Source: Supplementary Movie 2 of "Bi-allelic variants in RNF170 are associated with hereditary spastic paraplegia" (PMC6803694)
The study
The authors study RNF170, a ubiquitin E3 ligase that targets IP3 receptors (calcium release channels of the endoplasmic reticulum) for degradation, in families with hereditary spastic paraplegia, in patient fibroblasts, in SH-SY5Y cells and in zebrafish. In zebrafish they knock down the orthologue rnf170 with antisense morpholinos.

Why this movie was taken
It is part of a touch-evoked motility assay at 48 hours post fertilisation (hpf). Wild-type (AB × Tup LF) embryos were injected at the 1–2 cell stage with E3MO, a splice-blocking morpholino against the intron 2–exon 3 junction of rnf170. Companion movies show control morpholino embryos (targeting a human beta-globin intron) and embryos given other rnf170 morpholinos. Several live embryos lie in one field, filmed in transmitted light with no fluorescent marker, and are gently prodded with a blunt implement (presumably the dark rod in view). Single panel; no clock or scale bar is visible, and the frame interval is not given.

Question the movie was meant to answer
How do E3MO-injected embryos respond to touch at 48 hpf?

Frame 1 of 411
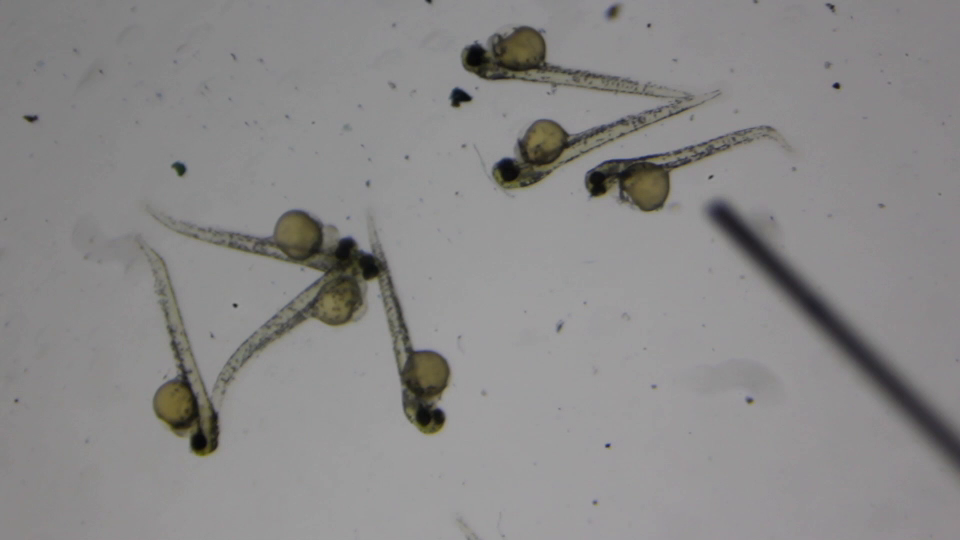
Each zebrafish embryo here carries a complete touch-escape circuit, and knockdown of rnf170 may have weakened it. From work in normal fish, Rohon-Beard neurons in the trunk and trigeminal neurons in the head sense touch and excite spinal and hindbrain interneurons, including the Mauthner cells. These drive motor neurons, whose axons make the segmental trunk muscle contract, first as a sharp bend and then as alternating tail beats. By 48 hpf, a touched embryo normally darts away. Rnf170 tags activated IP3 receptors for degradation, so its loss probably leaves excess receptor and disturbs calcium handling in neurons, muscle or both. Prodding tests the whole chain but cannot by itself say which link fails.

Seven embryos lie out of their chorions with pigmented eyes, melanophores along the trunk and large round yolks, broadly fitting the stage. Development is not entirely normal, however: several trunks or tails curve, one tail tip hooks sharply, and clear swellings between head and yolk suggest pericardial oedema. Such defects could impair swimming mechanically or reflect general morpholino toxicity, so the control embryos matter. The rod touches no embryo yet, and a single frame cannot show whether any is moving, so this is the pre-stimulus baseline.

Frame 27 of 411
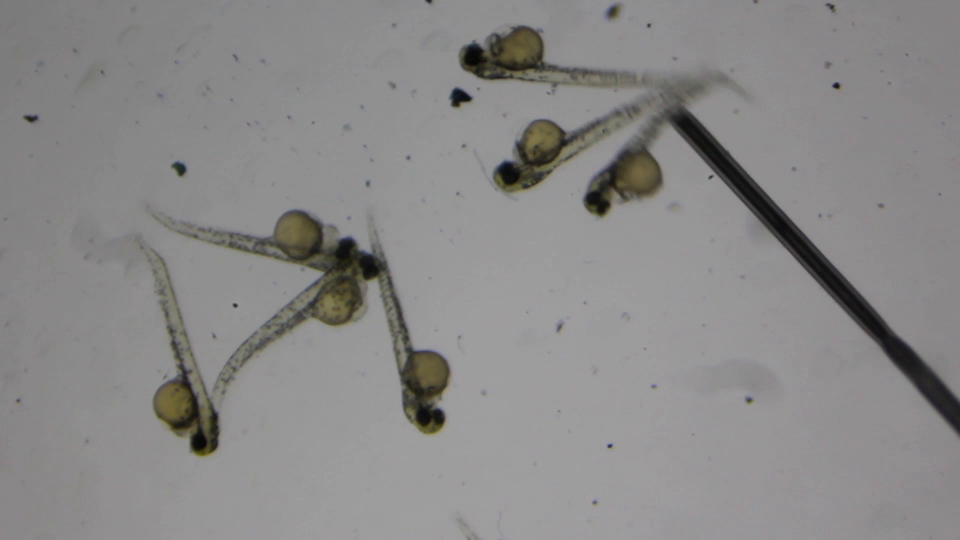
The first touch has now been delivered to the tails of the three clustered embryos, which would excite Rohon-Beard endings in the skin there, but the movement so far may be entirely passive. Until contact, all seven embryos lay still. That is not itself a defect, because in normal fish spontaneous coiling has largely faded by 48 hpf.

As the rod sweeps into the tails, the nearest embryo pivots around its yolk: its tail swings the way the rod is pushing while its head tips the other way, as a lever would. The tails of its two neighbours shift and blur, yet their heads and yolks barely move. A rapid muscle contraction could also blur a tail, so an active flick cannot be excluded. No embryo has darted away, but contact is too recent to call that a failed escape. What these three do once the rod withdraws will be more telling. The four untouched embryos remain motionless.

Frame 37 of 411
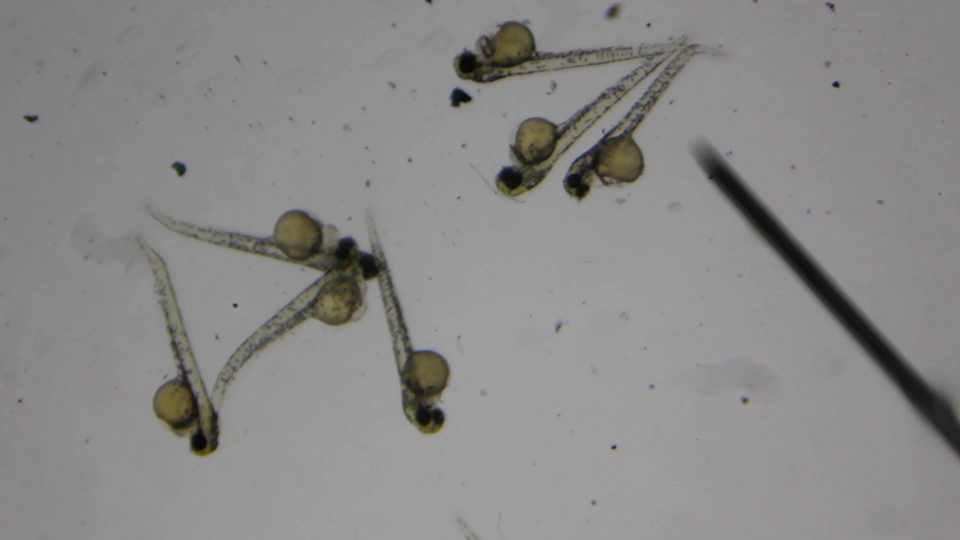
The three touched embryos do not escape: their trunk muscle produces no visible swimming even after the rod lets go. Their tails and yolks shift the way the rod pushes, come to rest while it is still against the nearest tail, and then hold that position as it withdraws. Movement that tracks the push and ends with it is best explained as passive, which strengthens the earlier reading, although a brief flick hidden in the first blur remains possible.

In normal 48 hpf fish, touch triggers a bend within tens of milliseconds, followed by swimming that carries the animal away. At ordinary video rates that would fall within this interval, but the frame interval is not given. Signalling has probably failed or stayed below threshold somewhere between the Rohon-Beard endings and the muscle, and this touch cannot say where. A weak stimulus is also possible, so repeated prods matter. The four untouched embryos stay still.

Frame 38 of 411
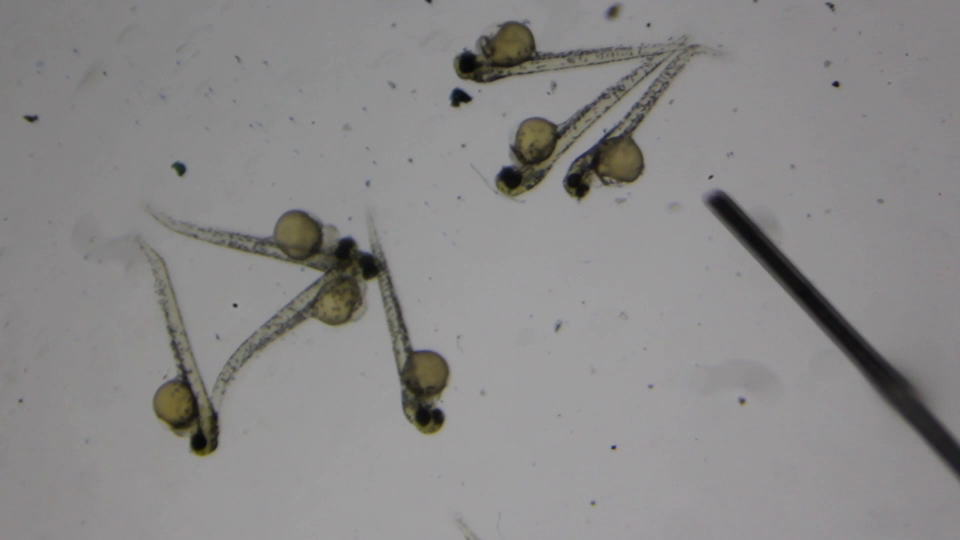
The seven embryos do not visibly change over this single-frame step: their heads, yolks and tails stay where they were while only the rod draws further back. The three touched embryos therefore show no delayed bend or swimming as the rod leaves, and their tails keep the positions the push gave them. This fits the passive reading, but one frame adds little, because its duration is unknown and any fast escape bend would have come at contact.

The stillness cannot separate a block in sensory neurons, spinal circuit or muscle, nor can it show whether disturbed calcium handling after rnf170 knockdown is the cause. The four untouched embryos have yet to be tested, so their quiet says nothing about their reflex.

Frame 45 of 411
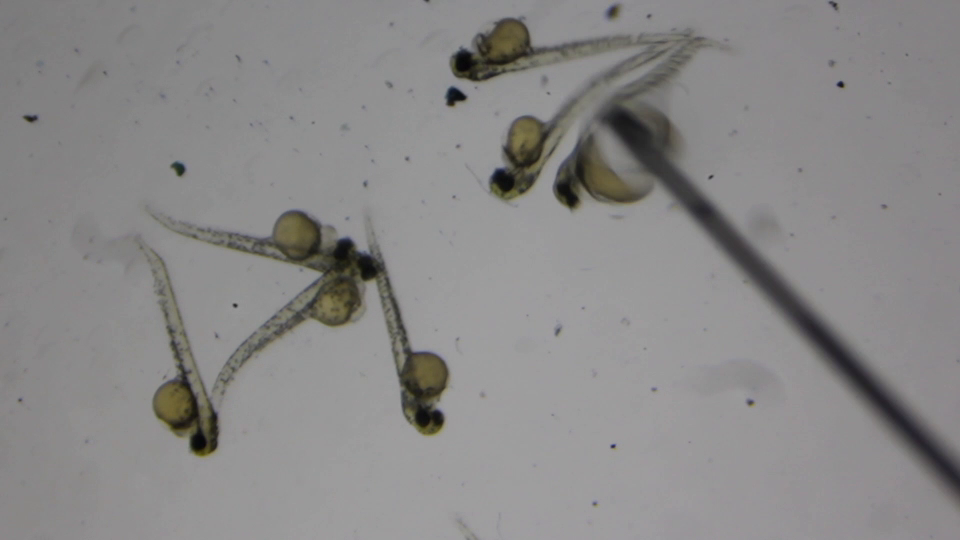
The embryo nearest the rod is approached again, this time over its yolk and adjoining trunk, and nothing shows its muscle answering; the movie does not show that its skin is being pressed. It stays still as the rod nears. Its yolk then seems to split into curved slices around the tip, and the trunks of its two neighbours appear to bow away.

This is best explained as refraction. The rod has gone out of focus, as if it were at the water surface above the embryos, where a dimple would act as a lens. Heads, yolks and a loose particle that has no muscle all shift the same way, away from the tip, by a small amount that falls off with distance. Living yolk is unlikely to be cut into crescents like this, and the tail tips stay together.

A light contact or a brief contraction could be hidden beneath the distortion. Because touch endings may not have been excited at all, the stillness so far is not a fair test of the reflex. The four untouched embryos stay still.

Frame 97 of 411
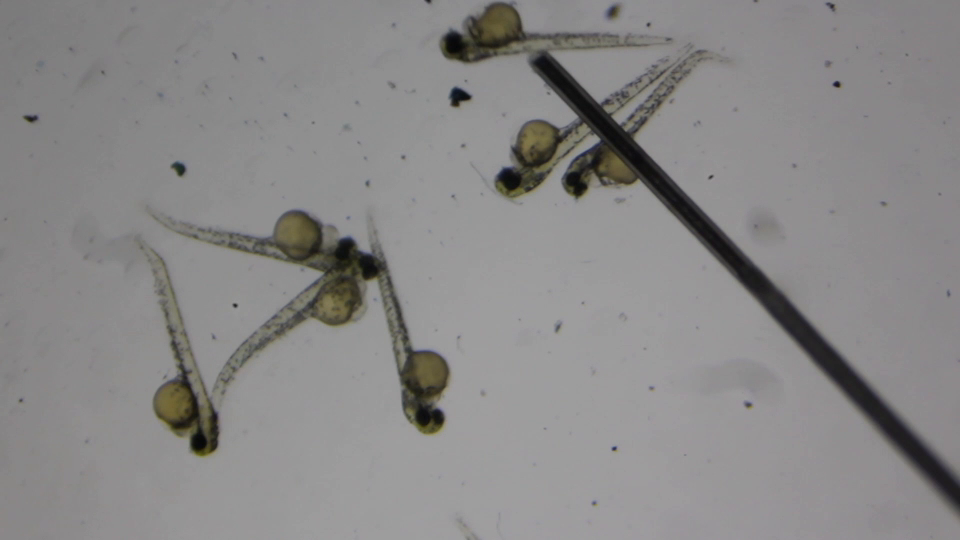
The second approach does not make any embryo swim away, but only the outermost one has clearly been pushed since. The nearest embryo and its middle neighbour seem to shift and their yolks to stretch twice while the rod is repositioned. Each time they return, together with a loose particle, to almost exactly where they lay, so these were refraction at the water surface and not movement. The shaft then rests over the pair and they lie still. A brief contraction could be hidden in the distortion, but no tail beating follows.

The rod then advances to the trunk of the outermost embryo, which slides most of a yolk's width away from the tip with its body nearly straight. Its head and tail move broadly together and its tail separates from its neighbours', so this is probably a passive push, not the bend that normally starts an escape.

How firmly the shaft touched the pair is unknown, so their stillness is weak evidence of a failed reflex. Contact with the outermost embryo is recent, and its response remains open. The other four stay still and untested.

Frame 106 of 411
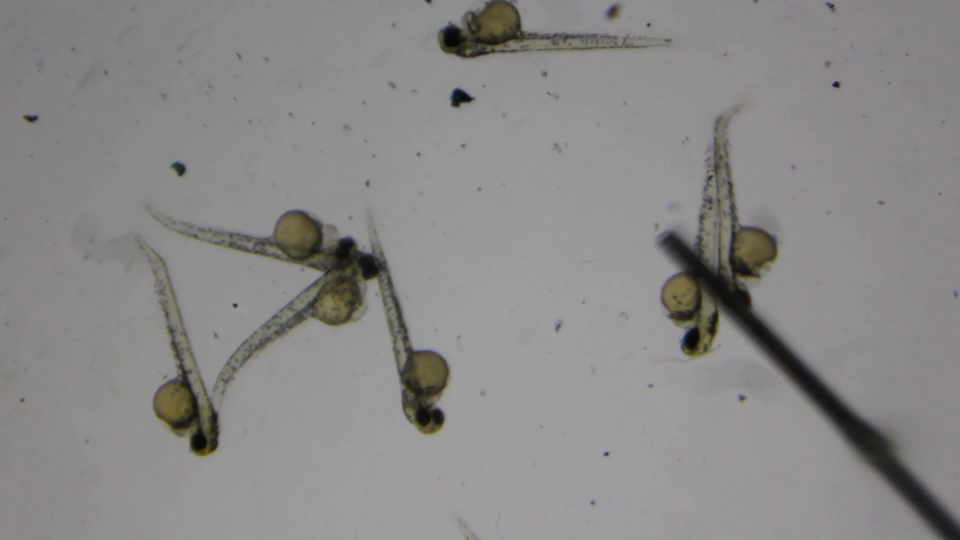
The two embryos under the rod are carried a long way across the dish and still show no escape swimming, which makes too weak a stimulus a less likely explanation. They start moving when the rod is drawn back, travel about as far and in the same direction as its tip, and come to rest near it. They stay side by side and nearly straight while swinging round, which fits dragging. Blur could still hide a brief contraction.

Such a sweep probably excites touch endings along the trunk, and perhaps inner-ear hair cells too, so several sensory routes into the hindbrain and cord should be driven. The failure may therefore lie further along, in interneurons, motor neurons or muscle, though a shared sensory defect remains possible.

The hooked tail tip keeps its shape throughout, so it is probably a fixed malformation rather than a held contraction. The outermost embryo, freed from the rod, also stays still and straight: its touch evoked no visible swimming. The four untested embryos do not move.

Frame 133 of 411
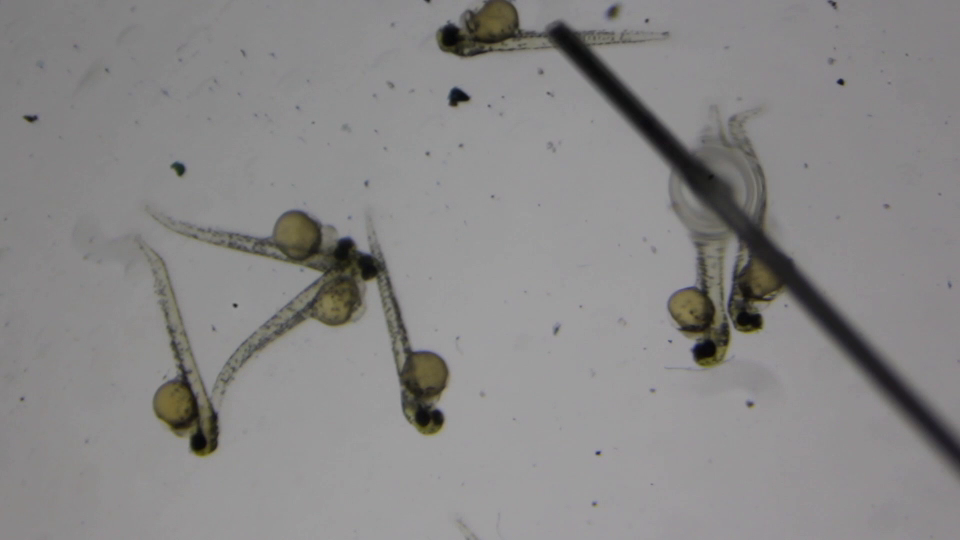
The outermost of the three prodded embryos is approached and probably touched again, and it still neither turns nor swims. Its mid-trunk arches away from the rod tip, then looks straight once the rod has moved toward its tail. Head and tail tip stay almost in place throughout. In normal fish, an escape bend swings both ends and then launches the animal. This local arch is more likely refraction at the dimpled water surface around the rod, perhaps with slight pushing, than trunk muscle contracting on one side. The overlap cannot show how firmly the skin was touched, so sensory drive may have been modest.

The dragged pair shift slightly and their tails part as the rod lifts off, then they remain where they were left, with no delayed swimming. Their later trunk distortion has the same optical cause. Persistent inactivity fits a weak reflex, but does not distinguish rnf170-dependent neural or muscle dysfunction from morpholino toxicity. The other four remain still and untested.

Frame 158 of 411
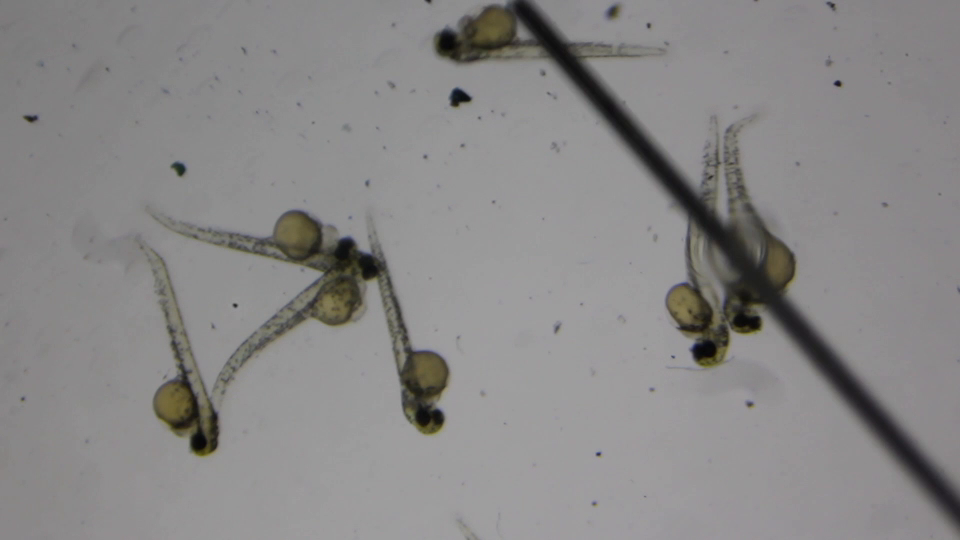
The prodded embryos still produce no escape swimming, although the outermost one makes a small, abrupt shift as the rod tip moves from its mid-trunk toward its yolk. Head, yolk and tail all move the same way, the tail farthest, and the body stays nearly straight, settles and stays put. In normal fish an escape begins with a strong bend to one side and then carries the animal off, so this is more likely a nudge, or release from a slight push, than muscle activity. A weak twitch too brief to resolve remains possible.

The dragged pair keep their heads and tail tips almost in place. The yolk of one briefly looks split and stretched, then round again, which supports the earlier refraction reading and rules against real deformation. Because the shaft may be passing above them, their stillness is not a clear failed test. The four untested embryos remain motionless, so the weak reflex is so far shown in only three animals.

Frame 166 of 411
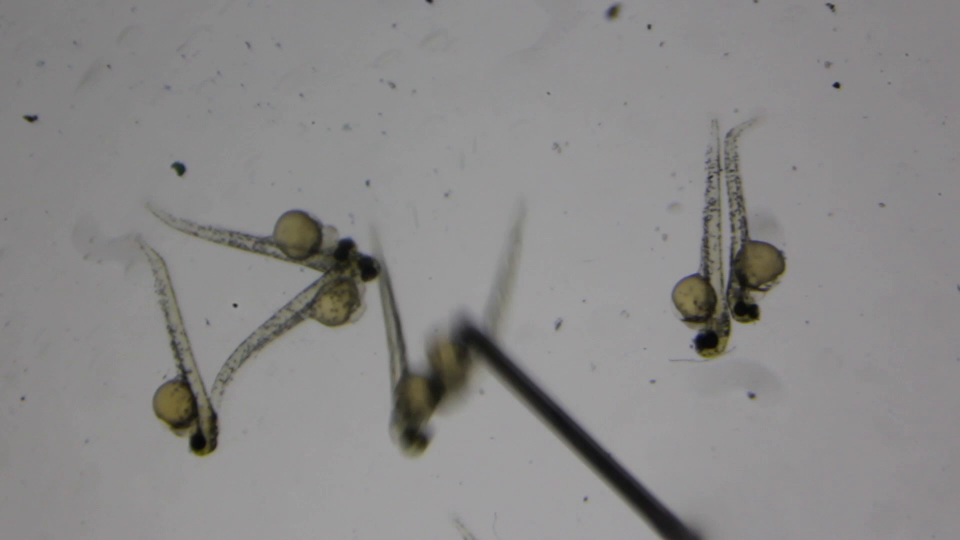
The outermost embryo still does not swim off on its own: it is carried across the dish with the rod and swings round without freeing itself. Its yolk and nearby trunk stay beside the tip throughout, its tail trails behind, and a loose dark particle by its head is swept along with it, all of which favour drag and water flow over propulsion. The trunk bows slightly midway and then looks nearly straight. Drag on a flexible tail would do this, though blur could hide a weak contraction. In normal fish, handling this strong would probably drive touch and inner-ear inputs together, so this embryo now joins the dragged pair in failing under strong stimulation.

The sweep ends against the nearest of the four untested embryos, giving it its first stimulus. Its head and yolk are knocked head-first by more than half a yolk's width and blur as its neighbour arrives, probably from the collision, but its response is still open. The dragged pair barely shift as the shaft leaves, and the other three remain still.

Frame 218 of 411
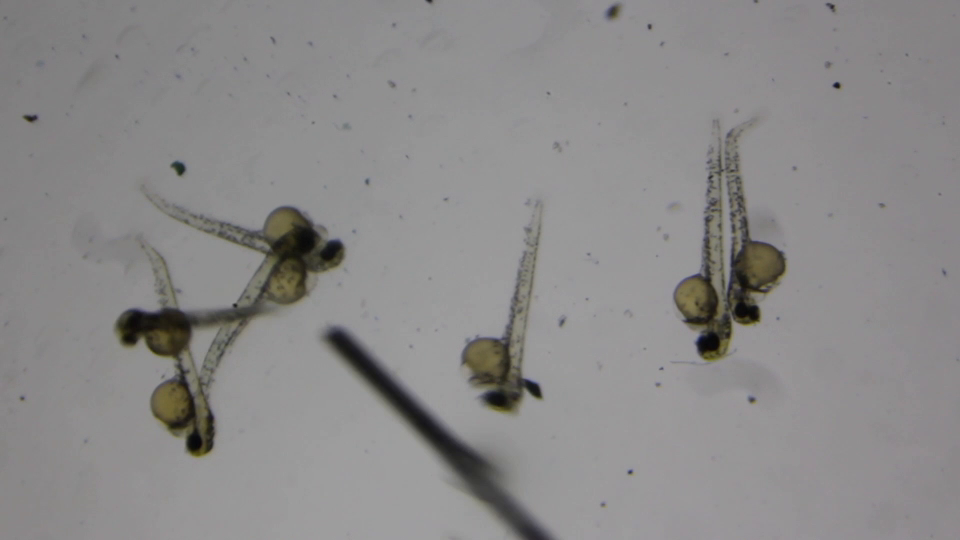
The middle embryo, jostled by the earlier collision, now makes the first convincing escape in this group, so E3MO does not abolish the touch circuit in every animal. It lies still while the rod rests over its trunk, shifts slightly, and then its whole front end swings round so sharply that for a moment the head points back toward its own tail. This fits the strong one-sided trunk contraction that opens an escape. The head then whips the other way and the tail beats from side to side, carrying the animal head-first about one body length, clear of the rod, onto a neighbour. It finishes about a quarter circle from its starting direction. The rod tip stays sharp and nearly still as the turn begins, and alternating tail strokes far from it cannot be a push.

Its chain from skin to left and right trunk muscle therefore works, although perhaps only above a raised threshold. Responses probably vary because injected dose and residual correct splicing differ between embryos, or because malformations do.

The two embryos with touching heads are displaced as the swimmer passes, the lower one by more than a yolk's width, probably pushed. The previously carried embryo settles straight without swimming; its bowed trunk and ring-shaped yolk were refraction at the water surface. The dragged pair remain still.

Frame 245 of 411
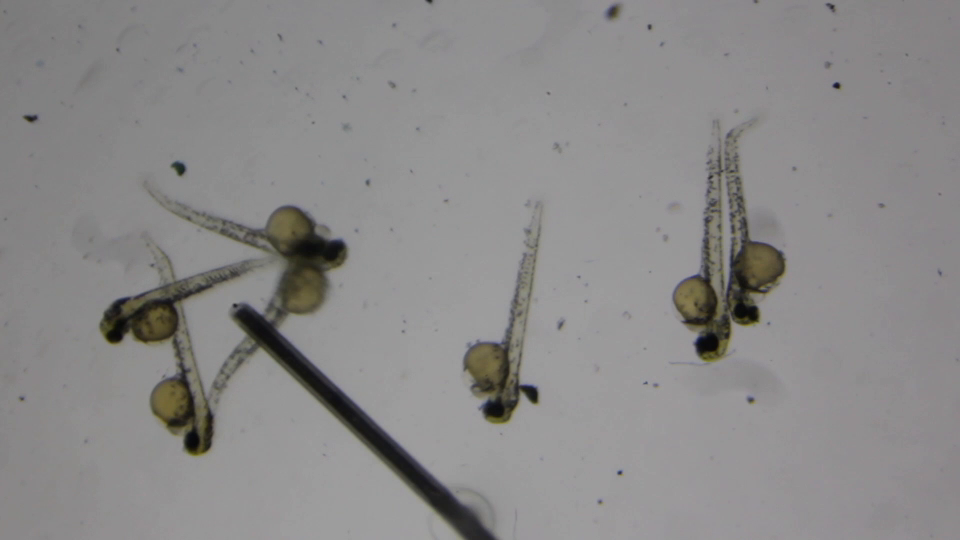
The swimmer's motor burst has ended, so its escape circuit works but its bout is short. The tail straightens, the head glides forward a little, and the body then rests across a neighbour's trunk. In normal fish, a touch at 48 hpf usually triggers sustained swimming. The brief bout may reflect weak drive or poor muscle output, though the neighbour may also have blocked it.

The lower of the two embryos with touching heads probably now makes a brief bend of its own. It stays still while the rod hovers and lowers over its trunk. Once the tip is in focus, and so probably touching, the trunk sweeps sideways in a broad blur, bends more sharply behind the yolk, and the yolk then moves away by about half its width. The tip shifts much less than the body, and the change is in the shape of the trunk instead of a swing of a rigid body, so contraction of trunk muscle is more likely than a push. A small unseen downward press remains possible. Its partner's head barely moves. No swimming has yet followed.

The fourth member of this group and the three embryos prodded earlier remain still.

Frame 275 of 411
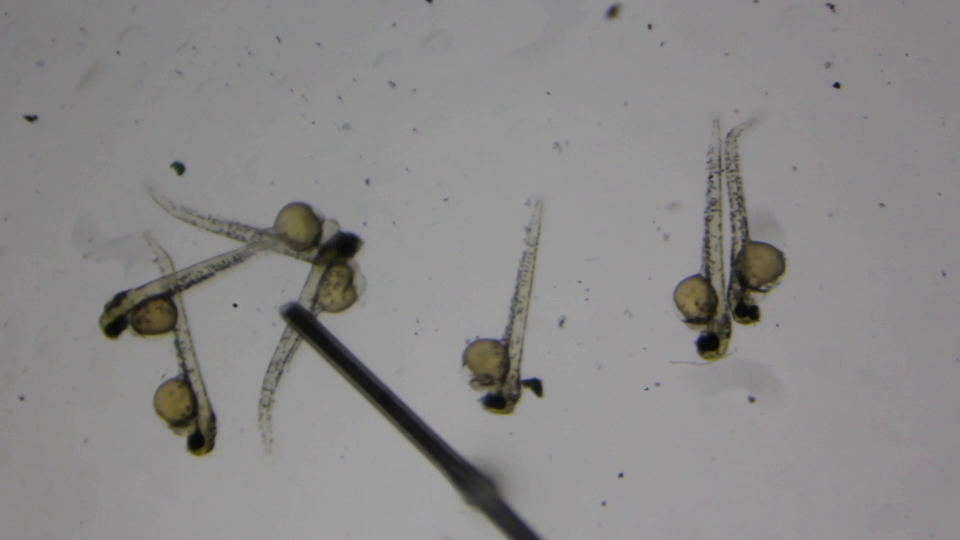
The touched embryo in the head-to-head pair does not turn its earlier bend into an escape: no swimming follows, and its head stays beside its partner's. Its yolk and tail move in two steps, each while the rod tip draws across the trunk in the same direction and, in the second, about as far. They hold still when the tip slides off and comes back. With the head as pivot, the tail naturally travels farthest and blurs most, so both steps are probably dragging. They do not explain the earlier bend, which came with the tip almost still. The tail keeps the curve it had before any touch, so that curve is body shape and not a held contraction.

If the earlier bend was a reflex, the circuit reaches the muscle but does not sustain the rhythmic drive swimming needs, and further touch does not restart it. A clear bulge beside this embryo's yolk supports pericardial oedema, so poor health may contribute.

Its partner shifts slightly, probably nudged. The swimmer makes no second bout, and the others remain still.

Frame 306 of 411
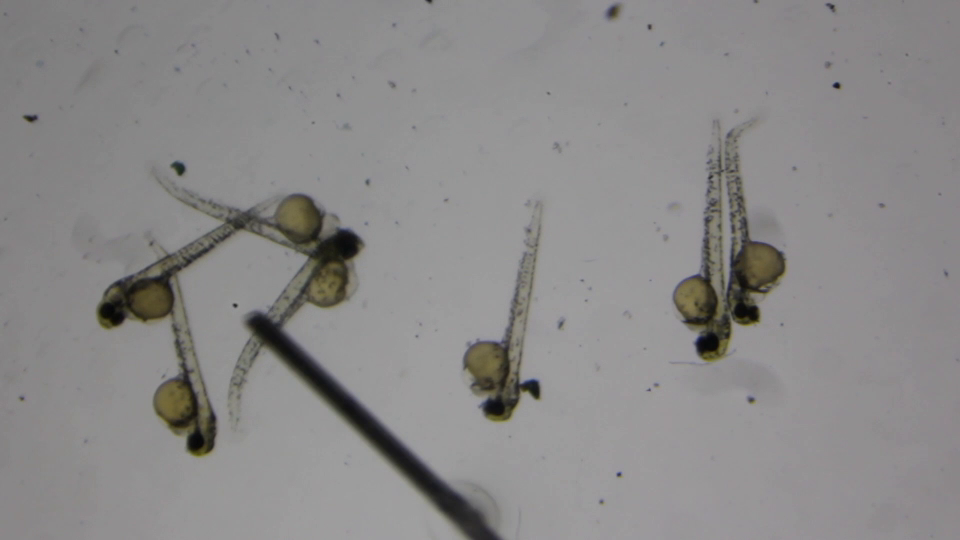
The touched embryo in the head-to-head pair still does not escape, and its movement here looks mostly passive. Its trunk stays almost still while the rod rests over it, then swings as the tip sweeps across in the same direction. Tail, yolk and head shift by decreasing amounts, as expected of a body pivoting near the head, and no rebound or opposite beat follows. The tail briefly blurs while the yolk remains fairly sharp, but a lever swing explains that too.

The earlier swimmer makes no second burst. Its tail swings gradually across its neighbour while its yolk shifts and its head seems to roll. That slow drift is more like settling, water flow or contact with the neighbour than muscle-driven swimming, and a weak postural contraction is only a remote alternative. Working motor output in this animal therefore still rests on its one short bout. The others show no active response.

